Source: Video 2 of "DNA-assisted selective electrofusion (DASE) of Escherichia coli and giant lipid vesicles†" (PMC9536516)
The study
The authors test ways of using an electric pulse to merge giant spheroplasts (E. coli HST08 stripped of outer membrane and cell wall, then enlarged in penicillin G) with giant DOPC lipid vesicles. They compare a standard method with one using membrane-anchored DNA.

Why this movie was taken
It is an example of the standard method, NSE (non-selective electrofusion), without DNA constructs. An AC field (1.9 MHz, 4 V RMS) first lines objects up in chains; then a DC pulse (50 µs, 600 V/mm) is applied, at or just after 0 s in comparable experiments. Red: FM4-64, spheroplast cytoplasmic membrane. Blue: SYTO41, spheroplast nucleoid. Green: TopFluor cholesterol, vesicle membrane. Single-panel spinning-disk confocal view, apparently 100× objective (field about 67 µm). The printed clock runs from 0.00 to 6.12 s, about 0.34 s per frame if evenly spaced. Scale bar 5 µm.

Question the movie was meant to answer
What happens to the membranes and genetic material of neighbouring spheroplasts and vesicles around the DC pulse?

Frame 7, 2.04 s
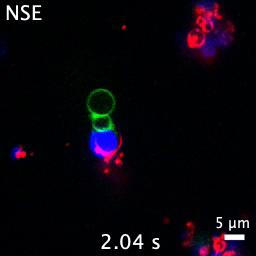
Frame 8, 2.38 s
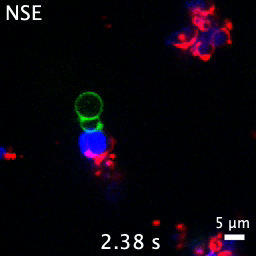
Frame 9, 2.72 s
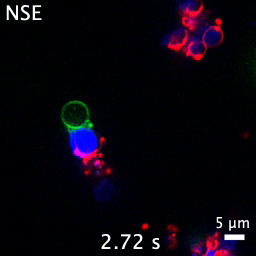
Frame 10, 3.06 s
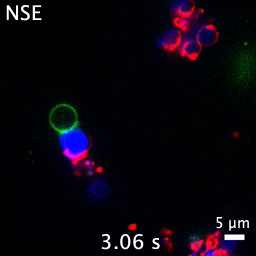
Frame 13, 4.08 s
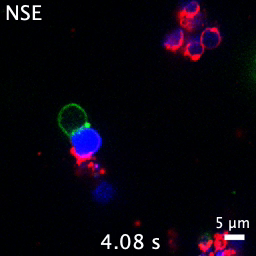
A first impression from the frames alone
One pulse is followed by three different vesicle fates, working outward from the bacterial membrane over seconds. Seen: the vesicle touching the spheroplast is gone by 2.04 s while the SYTO41 body widens. The smallest is squeezed and loses its lumen by 2.72 s with no measurable body growth. The largest stays round until 3.74 s, then sinks slowly to 6.12 s without fully merging. Both vesicle-vesicle contacts survive the likely pulse, and each vesicle is lost only once it touches the SYTO41 body. Known: a 50 µs pulse charges all contacts almost together, and pores in fluid DOPC usually reseal quickly. Inference: the later events may not be direct pulse fusion. The product may carry a lasting fusogenic or leaky state (long-lived pores, hybrid lipid, released cell contents) that passes to each new neighbour. Tension relay or continued AC compression are simpler alternatives.

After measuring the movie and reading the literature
One electric pulse, three staggered vesicle losses
In one chain after one electric pulse, the vesicle touching a wall-less bacterium vanished within about a third of a second, the next within about a second, and the third opened and filled with the bacterium's DNA-dye signal only about 2.1 to 2.4 seconds after the pulse; why it was late is untested.

First, what is missing. No test here can show why the third vesicle was late: there are no unpulsed vesicles, no marked pulse and no record of AC after the pulse. Everything rests on one chain of three vesicles.

The movie is Video 1 (Fig. 1C, E). A distant cluster shifts in blue but not red within frame 6, so colours are sequential and the jolt taken as the pulse falls near 1.7-2.0 s.

The staggered order is seen. V1, touching the spheroplast, is gone one frame later, and the body grows by nearly V1's estimated volume. Against simple fusion, green on the body rim does not rise then. V2 flattens and loses its lumen by 2.72 s. The body grows by about a fifth of V2's volume by then and somewhat over half by 4.08 s, so "no measurable growth" is too strong, yet V2's fate is unresolved.

V3 lies round on the body from 2.72 to 3.74 s. It does not merely sink afterwards: SYTO41 signal enters it, marginally at 4.08 s, clearly by 4.76 s, reaching about five times halo at 6.12 s, while the partition folds aside. Late fits are noisy. Rim green ends only modestly above its pre-pulse level, which probably includes crosstalk, so lipid mixing is weaker evidence than content entry. Summed blue nearly doubles before levelling off, probably through saturation. The claim that both vesicle-vesicle contacts outlived the pulse is shown only for V2-V3.

The cause is inference. V3 met the body after the pulse, so instant pulse fusion at that contact does not explain it unless V2 remnants carried a joined membrane. A slow contact that tears is preferred at about 0.45; tension relay follows. A state passed to each neighbour is unlikely: in the one comparable chain opened, s010, at least two vesicles sit on the hybrid for 3.4 s unfused, and larger vesicles of the lower chain stay unfused while in focus. One small vesicle is lost there on apparent contact, possibly through focus. V3 was itself pulsed, so any lasting state could be its own.

The paper shows the start and end and calls it fusion of neighbours. In the passages and figures I read it gives no order or delay; Fig. S8, another NSE event, was read only as a caption. PMC8188222 reports lasting leakiness of pulsed charged vesicles, not fusion. What remains new is the timing and dye entry in one vesicle: a modest case of delayed electrofusion.

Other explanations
1) The hybrid carries a fusogenic state to each new neighbour: about 0.08. For: 1 contact, V3-body, formed after the pulse and opened. Against: in s010 at least 2 vesicles stay seated on the hybrid over frames 9-19 (3.4 s), though they may only be pressed there; the lower chain reaches the hybrid by frame 11 and its larger vesicles stay unfused while in focus. One small vesicle there is lost at frames 11-12, which would favour this rival, but a similar object is visible at frame 17, so focus may explain it. V3 was pulsed too, so the state could sit in V3.
2) Tension or adhesion relay: about 0.25. Fits the shortening chain; tension not measured.
3) Continued AC compression: about 0.1. Methods do not say whether AC continues. The tilt of 22-29° by frames 10-13 argues against strong alignment, but drift is present too.
4) Overlap or focus for V3: about 0.1. Against: far-lumen blue 58 vs halo 11, folding partition. For: unstable late fits, one plane. For V2, leakage, bursting, engulfment or leaving the plane: together about 0.5.
5) V2 fusing into V3: about 0.05; outer radius stays 3.9-4.1 µm in frames 6-12.

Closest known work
PMC9536516 (opened, passages): nearest for the event. Same chain, start and end images; what is left as new is the order, the roughly 2 s delay and SYTO41 entry into V3.
PMC8188222 (opened, passages): nearest other work. A pulse can leave charged giant vesicles leaky for minutes while neutral ones reseal. Same: lasting post-pulse membrane state. Differs: permeability, not fusion; no cells or chains. DOPC vesicles here are neutral, so it does not directly predict a leaky V3.
PMC4167692 (queried, no passage returned): AC-aligned cell-vesicle electrofusion from the abstract; timing not read.
PMC11164401 (abstract only): waiting times to rupture and electrofusion under repeated DC pulses; no cells or chain order in the abstract.
From memory, not tested: Sowers on long-lived fusogenic states in red-cell ghosts; Teissié and Rols (1986) on contact made after electropermeabilisation. If right, the idea is old. My searches did not find them.

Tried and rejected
Nucleoid escape at frame 6: rejected, whole-field blue shift. First V3 tracker slipped in frames 7-8 and 17-19, replaced by a far-arc fit with halo control, itself noisy late. A check crashed. Hole counting in s010 crashed at frame 18 and misses small lumens, so judged by eye as well. Total green falls 65,252 to 29,252 from frame 6 to 19; focus, bleaching and dilution are not separated, so lipid loss is not claimed. Green spread from V1 to the body: looked for, not found.

